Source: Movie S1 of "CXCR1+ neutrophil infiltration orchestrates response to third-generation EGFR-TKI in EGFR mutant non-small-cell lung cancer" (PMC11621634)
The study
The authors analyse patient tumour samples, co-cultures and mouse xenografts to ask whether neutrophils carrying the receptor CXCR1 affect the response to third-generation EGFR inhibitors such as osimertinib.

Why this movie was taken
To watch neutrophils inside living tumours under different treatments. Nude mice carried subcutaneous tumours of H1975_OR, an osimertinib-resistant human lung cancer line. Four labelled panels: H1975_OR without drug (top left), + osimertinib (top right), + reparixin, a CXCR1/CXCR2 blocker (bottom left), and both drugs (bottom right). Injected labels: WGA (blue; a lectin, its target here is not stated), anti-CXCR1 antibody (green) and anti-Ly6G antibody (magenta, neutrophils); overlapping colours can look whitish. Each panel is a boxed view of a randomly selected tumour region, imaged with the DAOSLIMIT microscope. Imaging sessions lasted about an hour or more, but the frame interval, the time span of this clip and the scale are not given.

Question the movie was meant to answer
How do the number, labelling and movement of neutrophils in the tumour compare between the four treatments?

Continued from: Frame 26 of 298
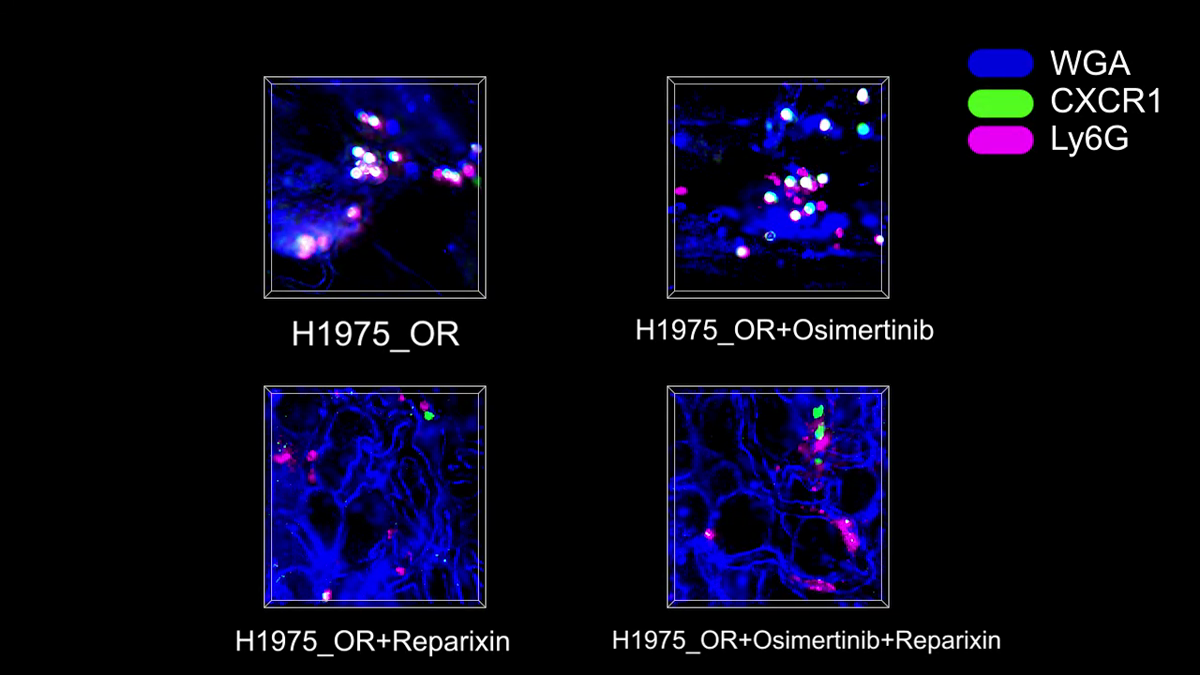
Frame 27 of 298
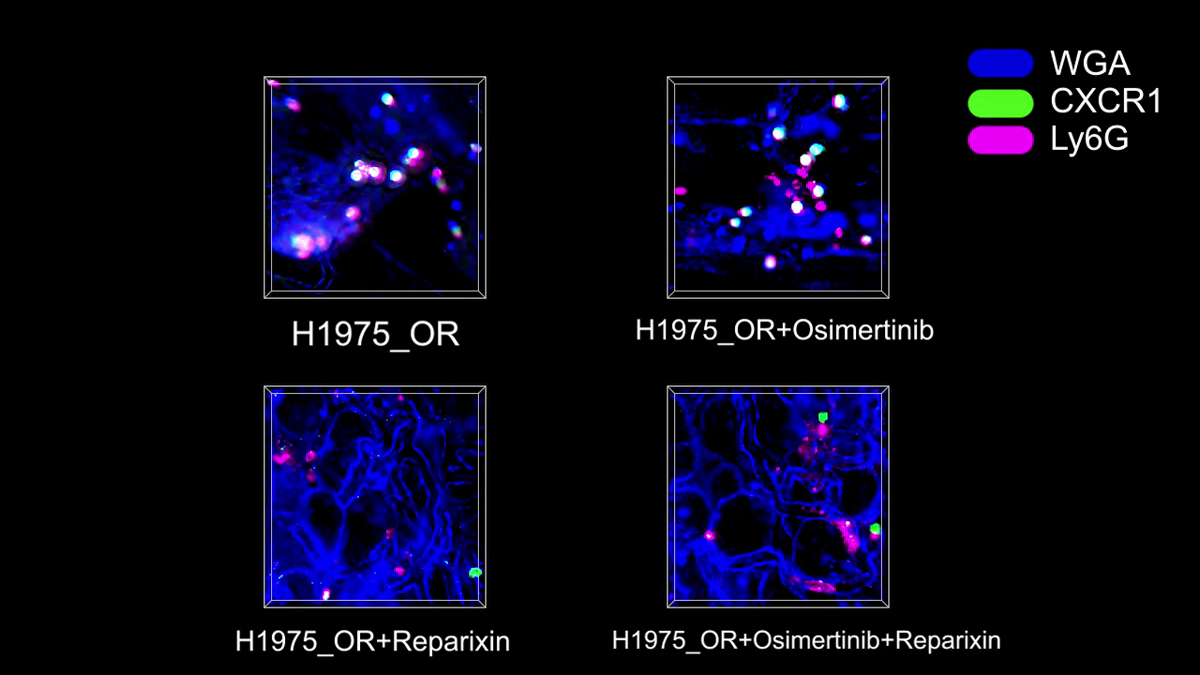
Neutrophils exchange again in all four tumours, around cells that stay lodged. In the untreated tumour the two double-positive cells that had joined the central cluster's upper side are gone, so their contact was brief; the cluster's core and the lower cluster hold. The row of Ly6G-positive cells has gone, and double-positive cells now form an arc along the rim of the dark space. One shows WGA, CXCR1 and Ly6G signals in sequence, probably a cell moving between channel captures, perhaps through a curved vessel. Under osimertinib, strongly CXCR1-labelled cells rearrange around the persistent CXCR1-low group.

With reparixin the adjoining pair leaves and a lone CXCR1 object appears at the opposite edge. With both drugs, fewer CXCR1 objects line the upper Ly6G patch, but two have Ly6G signal just beside them. This repeated pairing makes displaced double-positive neutrophils likelier, so separated signals may make CXCR1-positive neutrophils look rarer under reparixin. Exchange there still looks sparser.

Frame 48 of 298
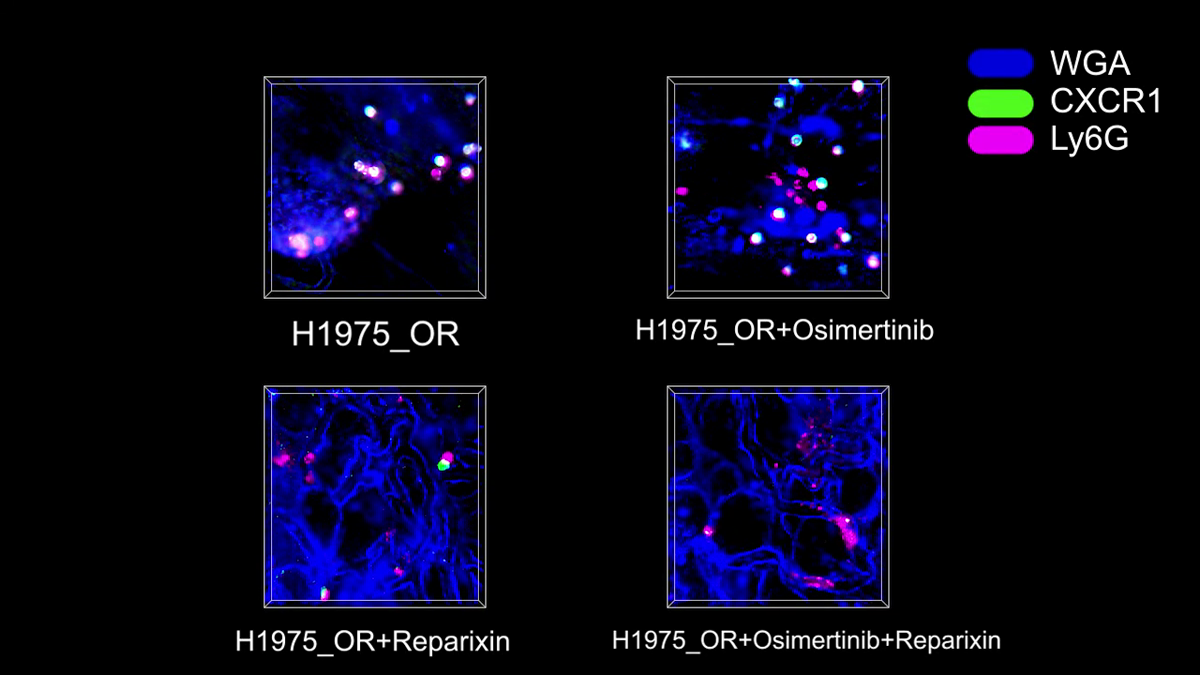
Neutrophils keep passing through all four tumours while a lodged minority stays. In the untreated tumour the Ly6G-positive, CXCR1-poor cell at the dark space's rim, present since frame 1, keeps its place while its neighbours are replaced several times, so it has probably adhered there or lies in the tissue. Several double-positive cells gather briefly in the upper tissue and then disperse; a bright cell joins the central cluster's lower side and leaves again, but the core remains. Under osimertinib, strongly CXCR1-labelled cells turn over and scatter around the persistent CXCR1-low group, except that one double-positive cell at its base shifts by only about a diameter per step or less up to frame 39, probably creeping.

With reparixin, the lone CXCR1 object leaves and none stands out until a CXCR1/Ly6G pair with a whitish overlap appears. That contact favours one neutrophil that moved between channel captures, though two touching cells remain possible. With both drugs, the CXCR1 objects depart, another visits briefly, and the Ly6G patches stay. CXCR1-labelled visitors remain rarer in both reparixin tumours, consistent with blockade but also with differing vessels.

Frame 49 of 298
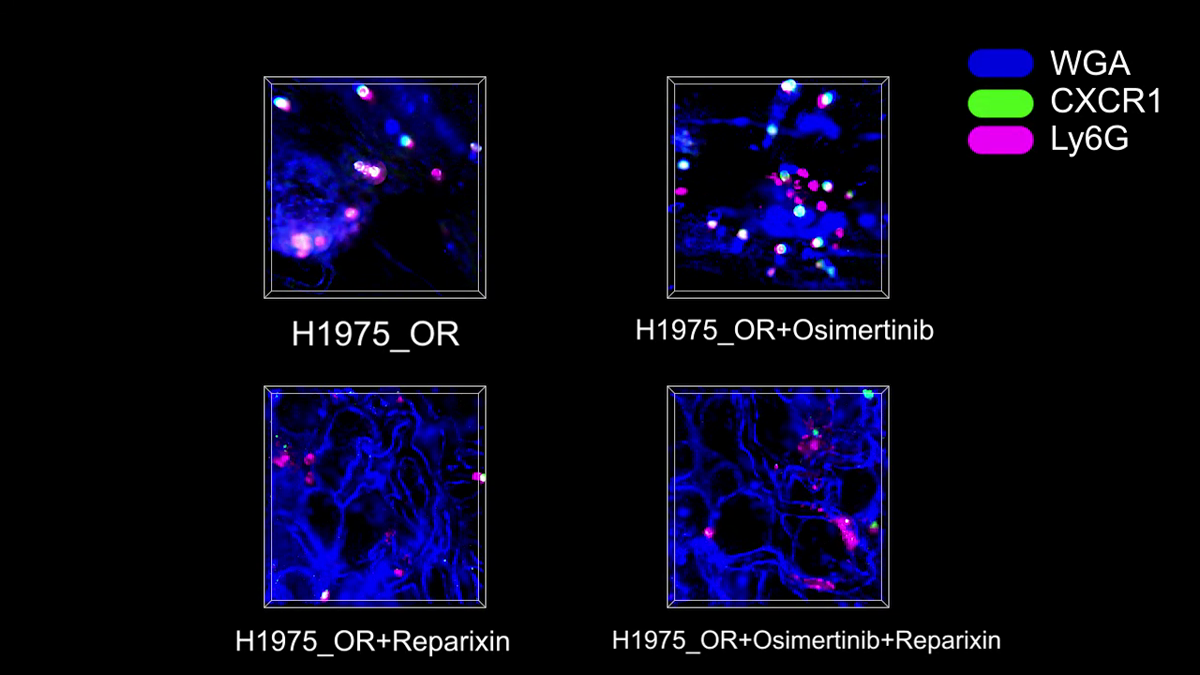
Neutrophils keep exchanging around a lodged minority, and the untreated tumour gives the clearest evidence of that split. Every strongly double-positive cell in the arc at the dark space's rim is gone except perhaps one at the field edge, while the Ly6G-positive, CXCR1-poor cell stays exactly in place. This strengthens the case that it has adhered. New double-positive cells appear in the upper tissue.

Under osimertinib, strongly CXCR1-labelled cells, many also WGA-labelled, rearrange around the unmoved CXCR1-low group. Some show ring-like labelling, as expected for a surface stain, so WGA probably marks blood cells as well as vessels.

With reparixin, the CXCR1/Ly6G pair leaves and a similar pair appears at the nearby edge. If it is the same neutrophil, the changed offset between labels fits movement between channel captures better than fixed misalignment. With both drugs, CXCR1 objects appear in a corner, within the upper Ly6G patch and near the brighter one. CXCR1-labelled cells thus still reach blocked tumours, though in smaller numbers.

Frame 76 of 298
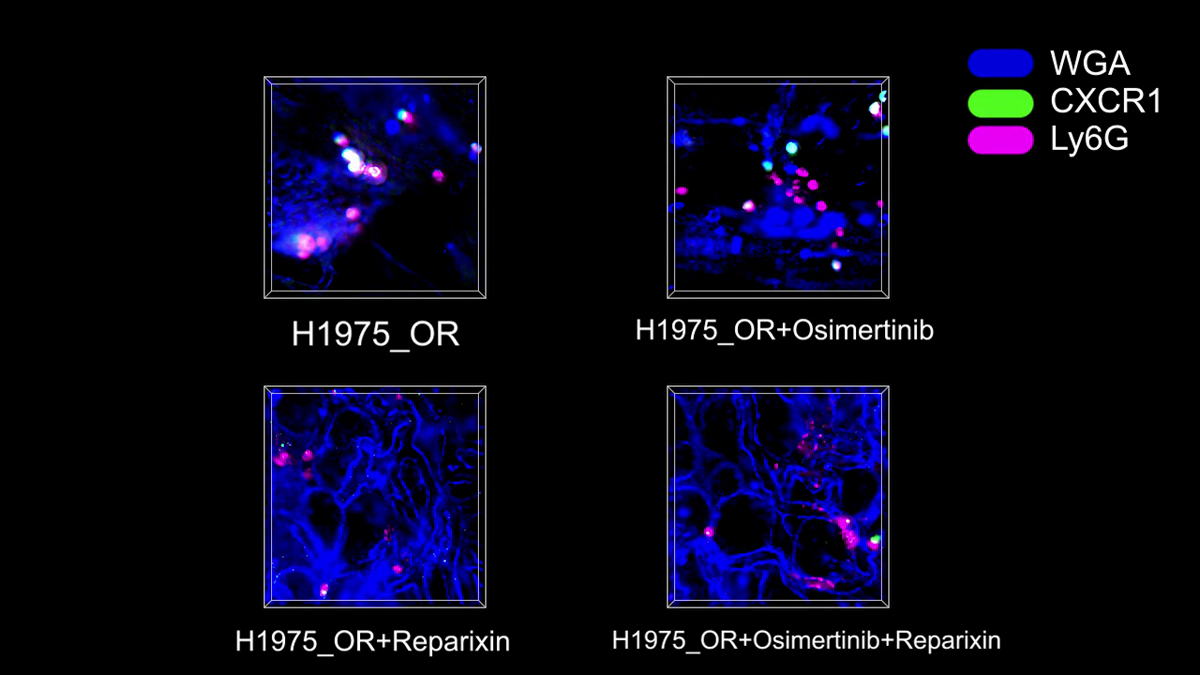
Neutrophils now accumulate at the untreated tumour's central cluster. A double-positive cell appears against its upper side, the bright group there enlarges, and it stays through several changes among the surrounding cells. The longer contact contrasts with the brief visits seen earlier and suggests cells being captured there, though similar cells could be replacing one another. In other damaged tissues neutrophils recruit one another by paracrine signalling, notably with LTB4 (PMC7372224); here a partly blocked vessel is equally possible. The Ly6G-positive, CXCR1-poor cell at the dark space's rim still holds, supporting adhesion.

Under osimertinib, strongly CXCR1-labelled cells fall from about a dozen to about half that, while the CXCR1-low group stays. Several line up along a WGA-labelled strand leading to that group, probably a vessel, so single-moment counts partly reflect fluctuating supply.

With reparixin, CXCR1-labelled cells visit the upper edge and a corner, then leave. With both drugs, a CXCR1/Ly6G-labelled object appears beside the brighter patch. Blocked tumours thus still receive such cells, but show no comparable clustering.

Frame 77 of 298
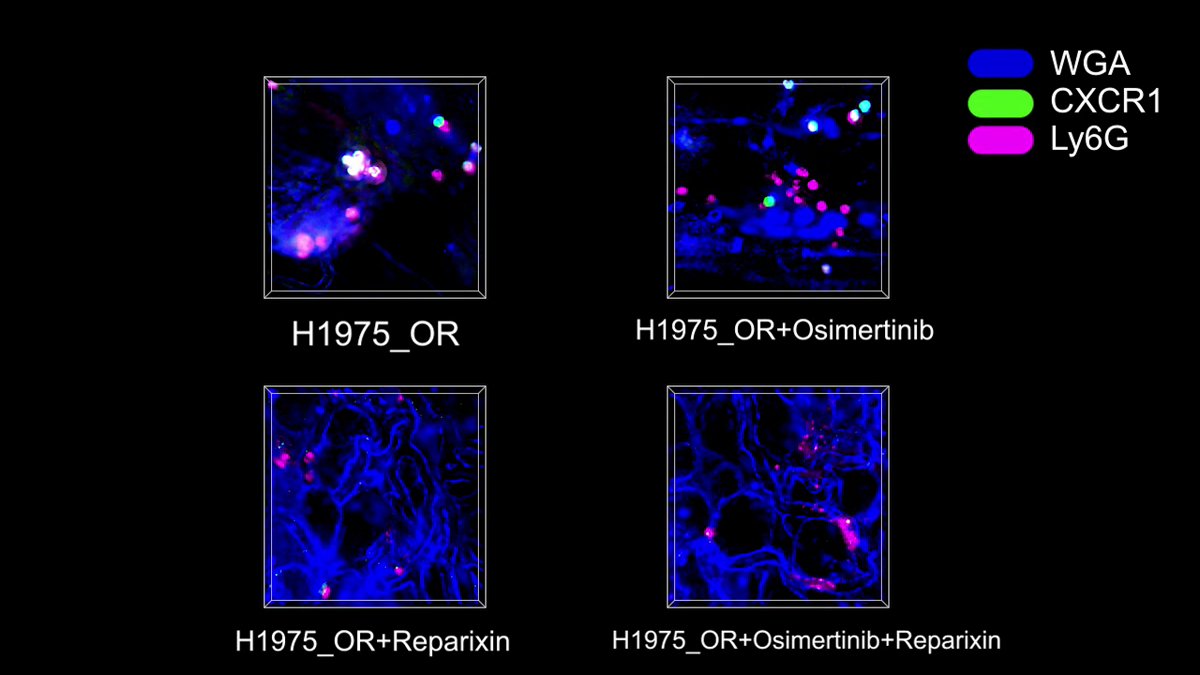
Neutrophils keep collecting at the untreated tumour's central cluster while looser neighbours turn over. A double-positive cell just above the cluster disappears and the cluster becomes a tighter, multi-lobed clump, so that cell may have joined it, though the step is too coarse to prove this. The Ly6G-positive, CXCR1-poor cell at the dark space's rim still holds.

Under osimertinib, the core of the CXCR1-low group is unmoved, but a few Ly6G-positive cells appear nearby, so this population also exchanges. Most CXCR1-high cells jump to new places. One below the group shifts only about a cell diameter, perhaps by crawling. The WGA-labelled strand leading to the group thins as the CXCR1-high cells beside it leave, so part of its signal probably came from moving contents rather than vessel wall.

With reparixin, the Ly6G-positive cells barely change. With both drugs, the CXCR1/Ly6G object beside the brighter patch leaves while the patches stay, making it another brief visitor.

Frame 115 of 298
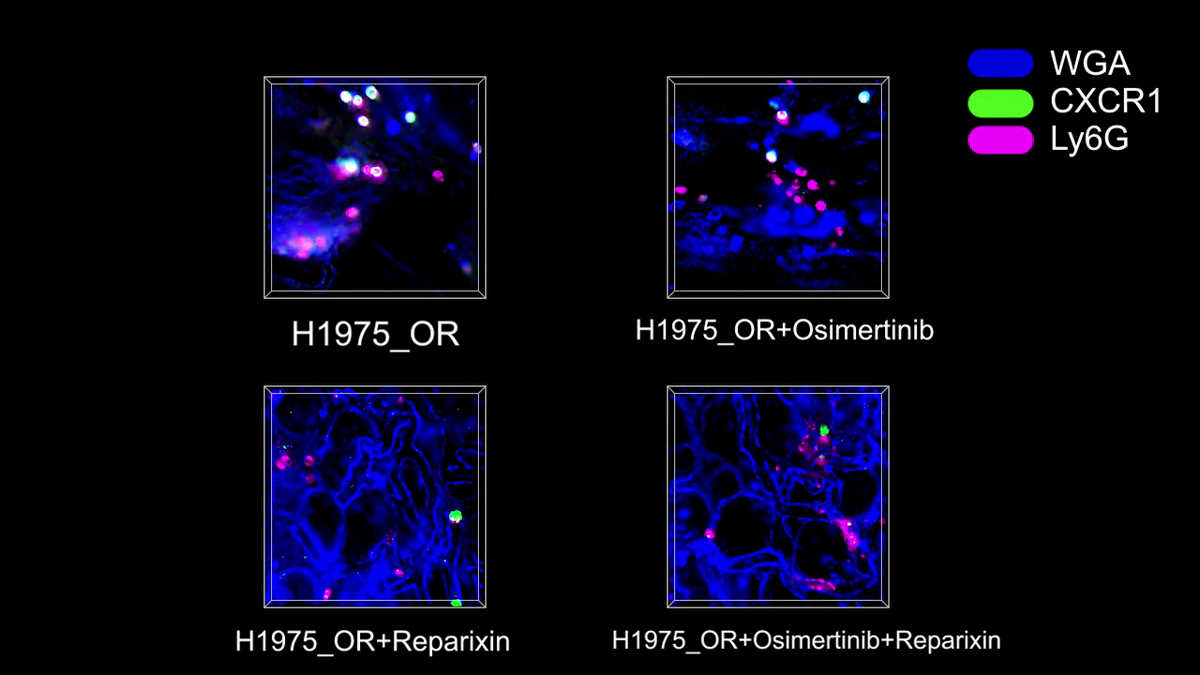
The untreated tumour's neutrophil cluster comes apart. Its tight double-positive clump rearranges around a ring-labelled cell, strings out into a short row, and then shrinks to that cell and a few companions, until a large, blurred double-positive body appears beside it at frame 115, probably fresh arrivals. The row suggests cells releasing along a vessel, so temporary adhesion or a partial blockage that cleared fits better than stable capture; my earlier "accumulation" was reversible. The lodged Ly6G-positive, CXCR1-poor rim cell and the lower cluster hold. A cell lodged between the two clusters has lost most of its CXCR1 signal since frame 1 but keeps Ly6G, through receptor loss or bleaching.

Under osimertinib, CXCR1-high cells thin to a few, several lying along the upper strand leading toward the persistent CXCR1-low group, again suggesting a supply route.

With reparixin, CXCR1-labelled cells visit repeatedly, up to three at once, mostly along one side. At one spot Ly6G lies nearly a cell diameter to the same side of CXCR1 on successive visits, and farther along it lies to the opposite side. Vessels delivering neutrophils that move between channel captures explain this better than chance pairs of cells. One visitor keeps its place for a step. With both drugs, visits also resume, near the brighter patch and then at the upper one.

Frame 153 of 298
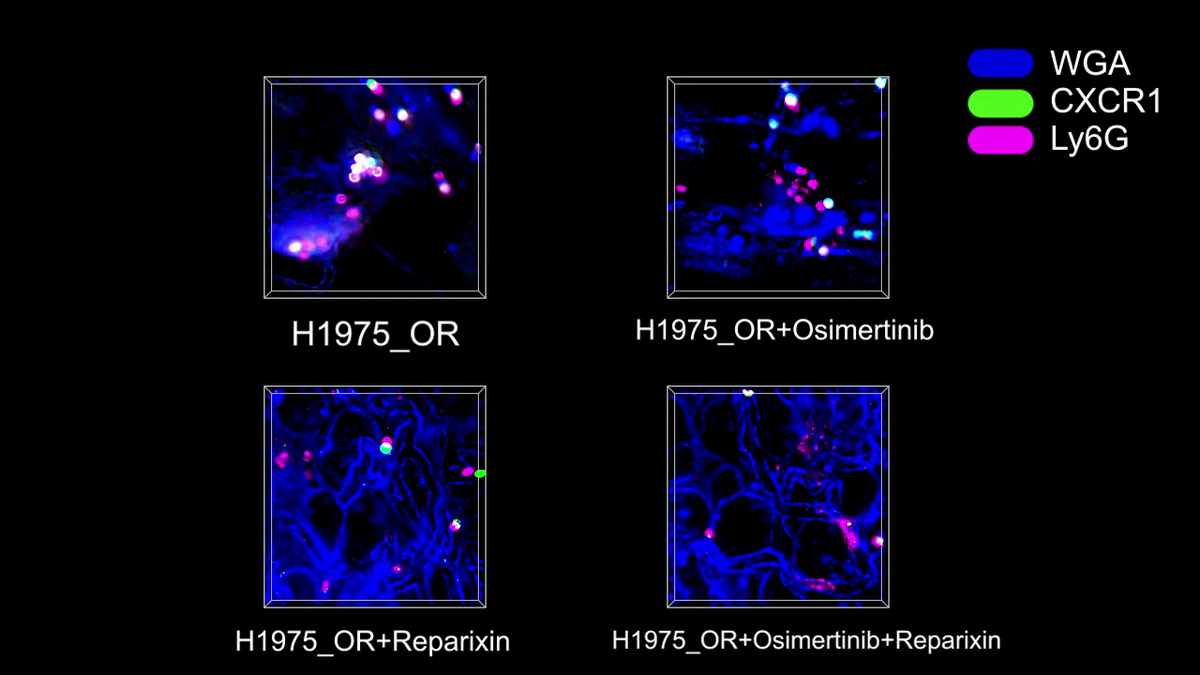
Neutrophils reassemble the untreated tumour's central cluster around the one cell that stayed. The ring-labelled cell holds its exact place while double-positive neighbours line up beside it, others appear above, and the group becomes a compact rosette. The break-up was therefore one phase of repeated assembly and release, which fits a persistent capture site, adhesive or a vessel narrowing; neutrophil-to-neutrophil signalling remains possible. Elsewhere a Ly6G-positive, CXCR1-poor cell appears at the field edge by frame 131 and is then seen about six cell diameters farther on, nearer the cluster, probably crawling through tissue, although most of that distance falls in one step. A double-positive cell appears at the outer side of the lower cluster and creeps about a diameter into it. The rim cell holds.

Under osimertinib, a strongly CXCR1-labelled cell appears against the CXCR1-low group and stays through the last few changes, so CXCR1-high cells can again be held there.

With reparixin, visits lapse and then return as three Ly6G/CXCR1 groupings, one a pair of separated, elongated signals, probably a moving cell. With both drugs, a double-positive cell appears stepwise nearer the field edge along a WGA-lined structure, perhaps one neutrophil crawling along a vessel. If so, blockade does not abolish motility, but neither reparixin tumour builds a comparable rosette.

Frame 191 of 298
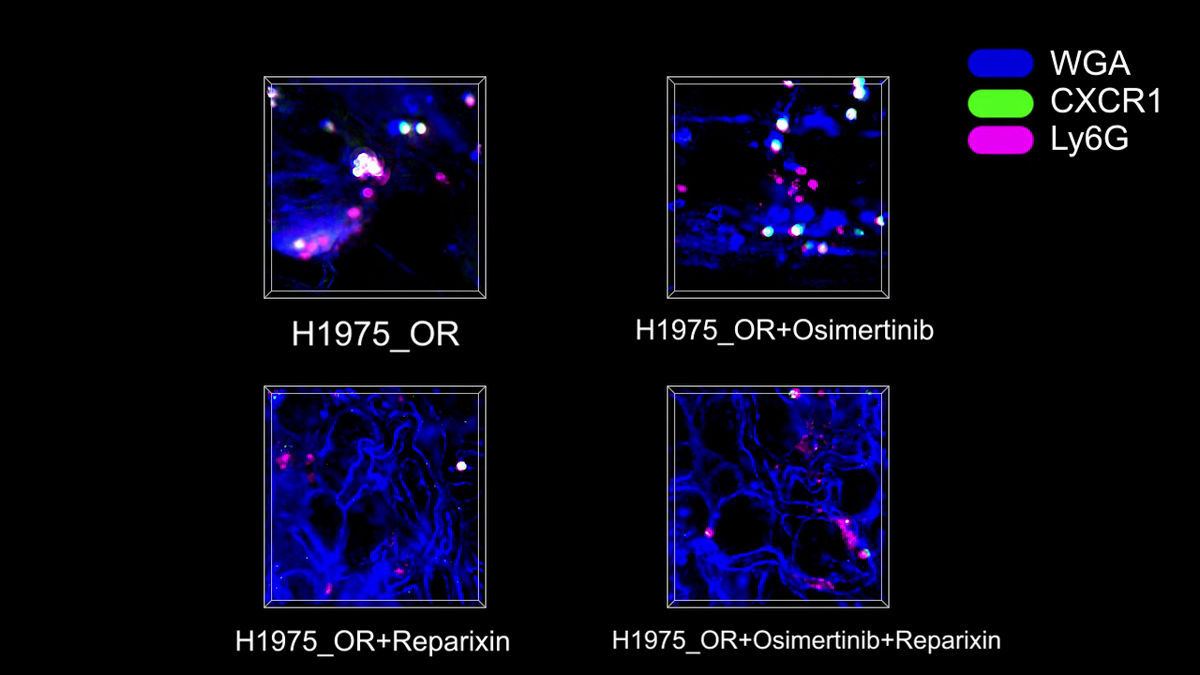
Neutrophils go through another round of release and reassembly at the untreated tumour's central cluster: the rosette loosens to a few ring-labelled cells, strings out into a row, then becomes a compact clump again. Return to the same spot strengthens the case for a persistent capture site, adhesive or a vessel narrowing. The Ly6G-positive, CXCR1-poor cell that entered from the field edge keeps advancing toward the clump in small steps of a diameter or less, the steadiest crawling so far. The rim cell still holds.

Under osimertinib, the CXCR1-high cell held at frame 153 left soon afterwards, but a different double-positive cell, below the thick WGA-labelled band, stays exactly in place throughout, so such cells can lodge. One cell at the lower side of the CXCR1-low group leaves, and Ly6G-positive, CXCR1-poor cells appear just below the group, then farther away, then are gone, so it may have crawled off. CXCR1-high traffic dips, then recovers along the upper strand.

With reparixin, visits stop, then four groupings appear at once near frame 179. Two double-positive cells follow; one leaves while the other stays for at least one step, its labels overlapping fully, as expected if separated signals come from moving cells. With both drugs, alternating CXCR1 and Ly6G signals briefly form short files, probably neutrophils moving through vessels. Brief retention is thus possible despite reparixin, but neither blocked tumour forms a rosette.

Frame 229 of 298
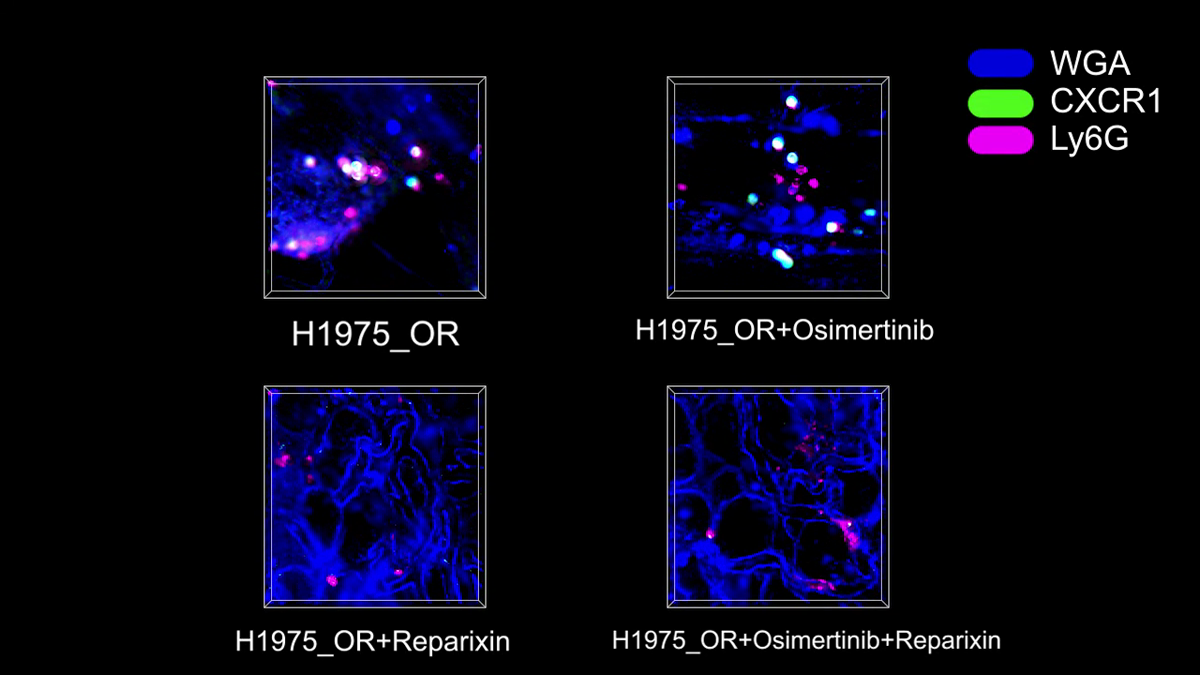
Neutrophils under osimertinib now also show stepwise advance that fits crawling. A double-positive cell appears progressively farther in from the field edge toward the thick WGA-labelled band, then its steps shorten from nearly two diameters to half a diameter or less and it remains at the band's end. A second enters from the opposite edge and appears farther along a lower, separate level in steps of about two to three diameters without slowing. Short, regular advances fit crawling or slow rolling better than free blood flow, though successive cells cannot be excluded. Another double-positive cell touches the CXCR1-low group briefly and leaves; that group holds.

In the untreated tumour, the crawling Ly6G-positive, CXCR1-poor cell reaches the underside of the central clump by frame 197 and then can no longer be told apart. The clump gains neighbours, then opens into a short row of ring-labelled cells, another release phase, while the rim cell stays.

With reparixin, the double-positive cell holds until about frame 200, then leaves, and later visitors pass along the same side. A Ly6G-positive, CXCR1-poor cell near the lower edge creeps about one diameter while its neighbours hold, probably slow crawling. With both drugs, cells again visit the brighter patch and leave. Blockade therefore leaves some motility, but still no rosette appears.

